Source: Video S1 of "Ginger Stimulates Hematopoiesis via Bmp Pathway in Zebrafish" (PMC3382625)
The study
The authors use transgenic zebrafish embryos to test whether ginger extract and its purified compounds affect blood formation, including after chemically induced anaemia. To count red blood cells, they film anaesthetised embryos in the tail region beyond the proctodeum.

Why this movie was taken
It is the untreated, normal (non-anaemic) reference at 5 days post-fertilization, and it shows the vessel used for counting. The embryo carries Tg(gata1:dsRed), which makes erythroid cells fluorescent; the signal is shown as white on black. There is one view, not side-by-side panels: the movie opens in bright field and ends in dsRed fluorescence; the exact switch frame is not stated. A yellow box, labelled in the opening frame, marks the dorsal aorta. Stated length is 3.0 s at 40 frames per second (120 frames); whether the two parts are continuous in time is not stated. No clock or scale bar is visible in the first and last frames; the paper gives its counting field as 327 × 246 µm, so roughly 1 µm per pixel if it applies here.

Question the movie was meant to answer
In a normal, untreated embryo, what can be seen of blood cells and their movement in the boxed vessel, in bright field and in fluorescence?

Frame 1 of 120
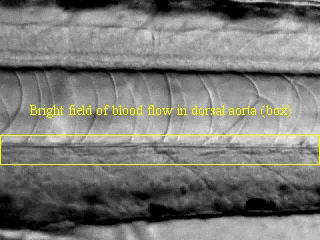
The tail of this five-day larva is built around the notochord, whose large vacuolated cells press against one another and show as curved boundaries across the central rod. Above it lies the spinal cord. Just beneath it, in the box, runs the dorsal aorta, which carries blood from the heart toward the tail tip, where it turns back into the caudal vein. The tissue below the box should hold that vein and the caudal haematopoietic tissue, an embryonic site of blood formation known from other work; the dark patches along its ventral side are probably melanophores.

Zebrafish red cells are nucleated ovals. At this age, other studies suggest that most are still from the primitive wave, with definitive cells joining them. The gata1 promoter is active in the erythroid lineage, so dsRed will pick these cells out from the vessel wall and muscle. The movie sets the untreated baseline: how many erythroid cells the aorta carries, and how they move.

For now the tissue looks intact, and fine lengthwise lines under the notochord fit the aortic wall. Overlying muscle, crossed by oblique lines that are probably myosepta, helps hide single red cells, and one still frame cannot show whether blood is flowing.

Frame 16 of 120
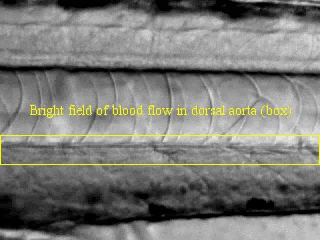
The heart pushes red cells tailward along the aorta, and one beat passes within this interval. Just under the crisp line below the notochord, pale and dark specks in a strip about 10 µm wide slide toward the tail while the notochord and spinal cord hold still. They move at roughly 0.3 mm/s at first, if the paper's field size and real-time playback apply. About two-thirds of the way through they smear into long streaks at roughly 0.6–0.8 mm/s, as systole would cause, and they are slowing by this frame. The crisp line is therefore probably the roof of the aorta or the lower edge of the notochord.

Nearer the ventral edge, coarser texture drifts the opposite way, headward, at a steady 0.1 mm/s or so, as expected for the caudal vein. Overlying muscle still hides cell outlines, so single cells cannot be counted.

The lengthwise lines sharpen and soften every few frames, and the spinal cord and ventral tissue do so with them. That is much faster than the flow changes, so it is more likely focus or recording jitter than the aorta widening.

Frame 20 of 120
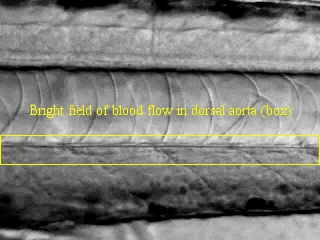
Aortic flow is fading after the beat: the red-cell texture keeps sliding tailward without a pause, but slows from roughly 0.5 to 0.35 mm/s at the assumed scale and real-time playback. The aorta therefore still carries blood between ejections, as an elastic artery recoiling in diastole probably would. The texture along the ventral band keeps drifting headward at about 0.1 mm/s and does not visibly slow with the aorta, which fits venous return beyond the reach of most of the pulse.

The lines beside the aorta blur briefly and are crisp again by this frame, while neither stream changes speed in step, so the blur says nothing about the beat. The oblique lines, probably myosepta, stay visible through it. A vertical line over the spinal cord is clearer now and may be a myoseptum or an intersegmental vessel.

The overlying muscle still breaks up the outlines of single red cells, so bright field gives direction and rough speed but no count.

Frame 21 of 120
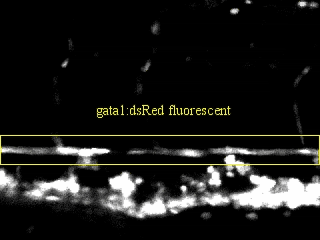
The erythroid cells now stand out as a narrow, uneven stream in the aorta, because the movie has switched to gata1:dsRed; the switch is not a change in the animal. Some streaks reach about 50 µm if the paper's field size applies. A red cell at the fastest speed seen in bright field would smear by less than 20 µm in one frame, so the longest streaks are probably several cells in file. Dim stretches and a gap suggest uneven spacing.

Sparse dsRed cells and faint streaks trace arcs up over the notochord and spinal cord, as expected for intersegmental vessels, with a few near the dorsal longitudinal vessel. The strongest, partly saturated signal lies below the aorta, where the caudal vein and haematopoietic tissue should be. Crisp round cells there are probably slow or lodged, perhaps maturing progenitors.

If the two parts align, the dsRed stream sits just below the crisp line, at the level where bright field showed tailward texture, and the ventral signal sits where texture drifted headward. One fluorescent frame cannot itself show direction.

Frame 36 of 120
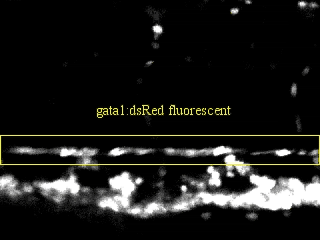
The heart drives erythroid cells along the aorta in a pulse that slows over this interval. dsRed-positive cells first smear into long streaks, then resolve into rounder spots, and all that I can follow move tailward, as in bright field. Their speed falls from roughly 0.7 to 0.2 mm/s at the paper's field size and real-time playback. This fits ejection fading into diastole, but one slowing is not a full beat.

The intersegmental vessels show both limbs of the circuit. In one, a cell leaves the aorta and climbs dorsally, with another behind it, as in an artery. In a neighbour, cells descend in file, and faint ones pass across the aorta toward the caudal vein, as in a vein.

Below, spots along the ventral band move headward at about 0.1–0.2 mm/s, so this is the caudal vein, while rounded clusters stay put, supporting cells lodged in the haematopoietic tissue. A dim cell beneath the band travels tailward instead, perhaps in a side channel. The few bright dorsal spots also stay put, so they are not freely circulating.

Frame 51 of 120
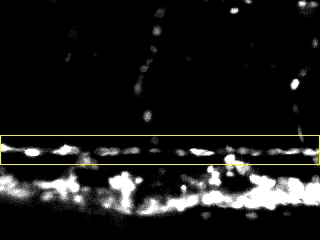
A second heartbeat drives erythroid cells through the aorta, and flow then fades without stopping or reversing. The separate dsRed-positive cells smear into an almost continuous stream early in the interval, at roughly 0.6 mm/s, then resolve into ovals moving at very roughly 0.25 mm/s, at the assumed scale and real-time playback. This surge peaks about 0.4–0.45 s after the first one, which gives a provisional beat length.

The same pulse probably feeds the intersegmental arteries. A bright cell turns out of the aorta just after the surge, climbs past the notochord and slows, while dimmer cells climb a second artery on the headward side of the vein. In the vein, cells keep descending in file, and a faint one crosses the aorta toward the caudal vein, so the box includes some blood outside the aortic stream.

Ventrally, clusters hold their places while spots between them move headward, fitting lodged cells beside venous flow. Two groups reach into the box without moving, so probably neither belongs to the aortic stream.

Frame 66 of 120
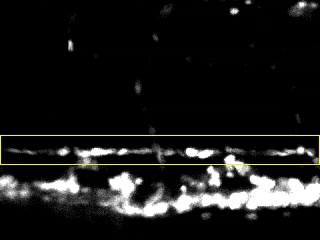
A third heartbeat pushes erythroid cells down the aorta, and one red cell now shows the return route. dsRed-positive cells smear into long streaks, then a bright group slows from roughly 0.6 to 0.25 mm/s at the assumed scale and real-time playback. The three surges suggest about 0.4 s per beat.

The second intersegmental artery, on the upstream side of the vein, takes up a brighter cell as this surge peaks. The cell climbs fast, at roughly 0.5 mm/s, then slows to about half that, as a pulse-driven cell would. In the first artery, the bright cell reaches the level of the dorsal longitudinal vessel and blurs there, while another leaves the aorta behind it.

In the vein between them, a cell descends, crosses the aortic stream without joining it and nears the ventral band. The cells that follow smear and bend opposite to aortic flow, fitting headward drainage through the caudal vein. The haematopoietic clusters stay lodged.

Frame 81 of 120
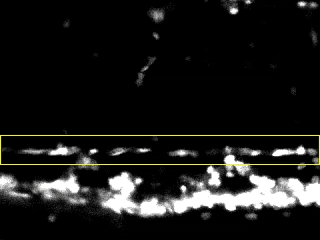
A fourth heartbeat passes down the aorta, and red cells lifted by both intersegmental arteries now converge on the vein through the dorsal longitudinal vessel. Aortic dsRed-positive cells merge into a nearly continuous stream at roughly 0.7 mm/s, then separate into short streaks still moving tailward at about 0.3 mm/s, at the assumed scale and real-time playback.

The bright cell that climbed the first artery now travels headward, blurred, at about 0.2 mm/s. The second artery's cell goes the other way: dim but traceable, it runs tailward at up to about 0.5 mm/s, slows, and reaches the top of the vein, where it meets a cell arriving from the first artery's side. New cells climb both arteries. In the vein, a fresh file descends, while the crossing over the aorta empties, so drainage comes in bunches.

In the ventral band, groups move headward at roughly 0.1 mm/s, and at about 0.2 mm/s nearer the head, beside clusters that stay lodged. One dim cell beneath the band moves tailward at about 0.1 mm/s, too fast for crawling, so a side channel probably carries it.

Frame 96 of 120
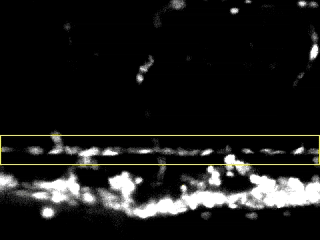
A fifth heartbeat drives erythroid cells through the aorta, and one red cell has now nearly completed the short intersegmental circuit. dsRed-positive cells smear into long streaks about midway, roughly 0.45 s after the last surge if playback is real time, then separate into shorter ovals. The cell that climbed the first artery keeps moving headward in the dorsal longitudinal vessel, slows as the aorta speeds up, almost stops just after the aortic peak, then resumes at about 0.2 mm/s toward the top of the vein. The pulse may arrive late there, or inflow from the second artery, which reaches the vein from the other side, may briefly oppose it; one cell cannot separate these.

In the vein, a bright cell descends slowly and then speeds up, shortly after the aorta does, while the file ahead crosses the aorta and emerges on the ventral side, refilling that crossing. A new bright cell climbs the first artery, slowing on the way; another leaves for the second.

A brighter cell rises from the ventral edge, turns tailward beneath the ventral band at about 0.2 mm/s and slows gradually, strengthening the case for a perfused side channel. Venous groups keep moving headward beside clusters that stay lodged.

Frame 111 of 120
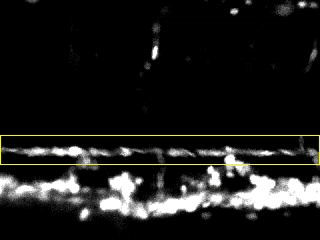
A sixth heartbeat drives the aorta, and the red cell I have been following turns into the intersegmental vein, joining arterial ascent, headward dorsal passage and venous descent in one route. It enters slowly, then descends at roughly 0.2 mm/s, at the assumed scale and real-time playback. The file ahead crosses the aorta and emerges ventrally.

The aorta's separate dsRed-positive cells merge into a near-continuous stream, again about 0.4 s after the last surge, then slow from roughly 0.55 to 0.25 mm/s. The second artery's cell accelerates with this surge, reaches the dorsal longitudinal vessel and turns headward at about 0.5 mm/s, away from the vein, so this artery feeds segments on both sides. In the first artery, a bright cell repeats the headward dorsal turn while a new one climbs and slows.

Caudal vein groups move headward at about 0.2 mm/s on the headward side and half that toward the tail, hardly changing with the aortic beat, beside clusters that stay lodged. Beneath them, the tailward cell nearly stalls and tilts as the aorta surges, so its channel probably bends or receives a delayed pulse.

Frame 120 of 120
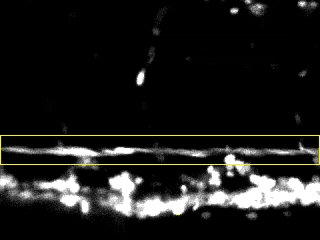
The heart starts a seventh pulse just as the movie ends. Aortic dsRed-positive cells separate into slow ovals that keep moving tailward, then smear back into a near-continuous stream over the last two frames. That is again about 0.4 s after the previous surge, if playback is real time.

In the vein, a bright cell slows from roughly 0.2 to 0.1 mm/s, then speeds up as the aorta does, so the pulse seems to reach the venous limb, though damped. Cells climb both arteries, the second receiving a new one as the surge builds. Another cell passes stationary dorsal spots headward at about 0.12 mm/s.

Ventrally, a bright venous group sweeps headward at about 0.2 mm/s. The stalled tailward cell turns dorsally to meet its edge, suggesting that the side channel bends into the caudal vein; I have not seen the cell carried off.

The untreated baseline is thus dense, pulsatile aortic flow, continuous venous return and a lodged erythroid pool.

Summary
The larval heart drives red cells tailward through the dorsal aorta in pulses, and the blood drains back through intersegmental and caudal veins. In bright field (0–0.48 s), single red cells cannot be outlined, but their texture slides tailward in the aorta through one beat and headward in the caudal vein. From 0.50 s, gata1:dsRed shows the erythroid cells. Seven aortic surges appear by 2.98 s, the first already under way and the last just starting, spaced about 0.4 s apart (close to 150 beats per minute) if playback is real time. In each, separate cells smear into a nearly continuous stream, then slow without reversing. Speed swings between roughly 0.6–0.7 and 0.2 mm/s at the assumed scale.

Two intersegmental arteries lift cells to the dorsal longitudinal vessel, and both feed the vein between them; the second also sends a cell headward. One cell leaves the aorta at about 1.1 s, travels headward from about 1.6 s, enters the vein at about 2.5 s and is descending by 2.75 s. Other cells in that vein cross the aorta without joining it. The caudal vein carries groups headward at a nearly steady 0.1–0.2 mm/s, while erythroid clusters below the aorta stay put, probably lodged in the caudal haematopoietic tissue.

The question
In a normal embryo, the boxed aorta carries a dense, unevenly spaced file of erythroid cells, moving one way and pulsing with the heart. Fluorescence shows this clearly: frame 21 catches fast streaks, frames 51 and 96 separated cells, and frame 120 the next surge. Bright field (frames 1–20) gives direction and rough speed, with a surge near frames 10–14, but not individual cells. The flow jumps from fading to near-peak at the switch, sooner than the next beat is due, so the two parts are probably not continuous in time. The movie gives no reliable cell count, because cells merge at peak flow, and the box also includes stationary groups and venous cells crossing the aorta. It shows one animal, with no anaemic comparison, and speeds depend on assumed scale and timing.

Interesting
First, many dsRed-positive clusters never move, including two groups reaching into the box. They could be maturing erythroid cells in their niche, since definitive erythrocytes are found in this tissue at 120 hours (PMC4666468), though trapped red cells are possible; the few fixed dorsal spots could also be autofluorescent pigment cells. Fixed ventral clusters also appear in the study's anaemic three-day video, where I could detect no aortic flow. I am sure they stay put, but not what they are. Hours-long imaging with an endothelial reporter, a progenitor marker and non-transgenic siblings would test this.

Second, the pulse fades along the circuit. Speed swings about threefold in the aorta and about twofold in the intersegmental vein, which follows by roughly 0.05–0.08 s, and hardly changes in the caudal vein. Thin vessels and a wide venous bed could damp it, keeping exchange flow steadier. Confidence is moderate, because the delays span only two or three frames. Faster imaging with simultaneous heart recording would measure them.

Third, several cells beneath the ventral band travel tailward, against the caudal vein, from early in the fluorescent part onward. The brightest rises from the ventral edge and finally turns dorsally toward the vein. This suggests a looping side channel or tributary that drains into the venous plexus. Confidence is good for the channel and low for the connection. Confocal stacks of a kdrl reporter with gata1:dsRed would map it.

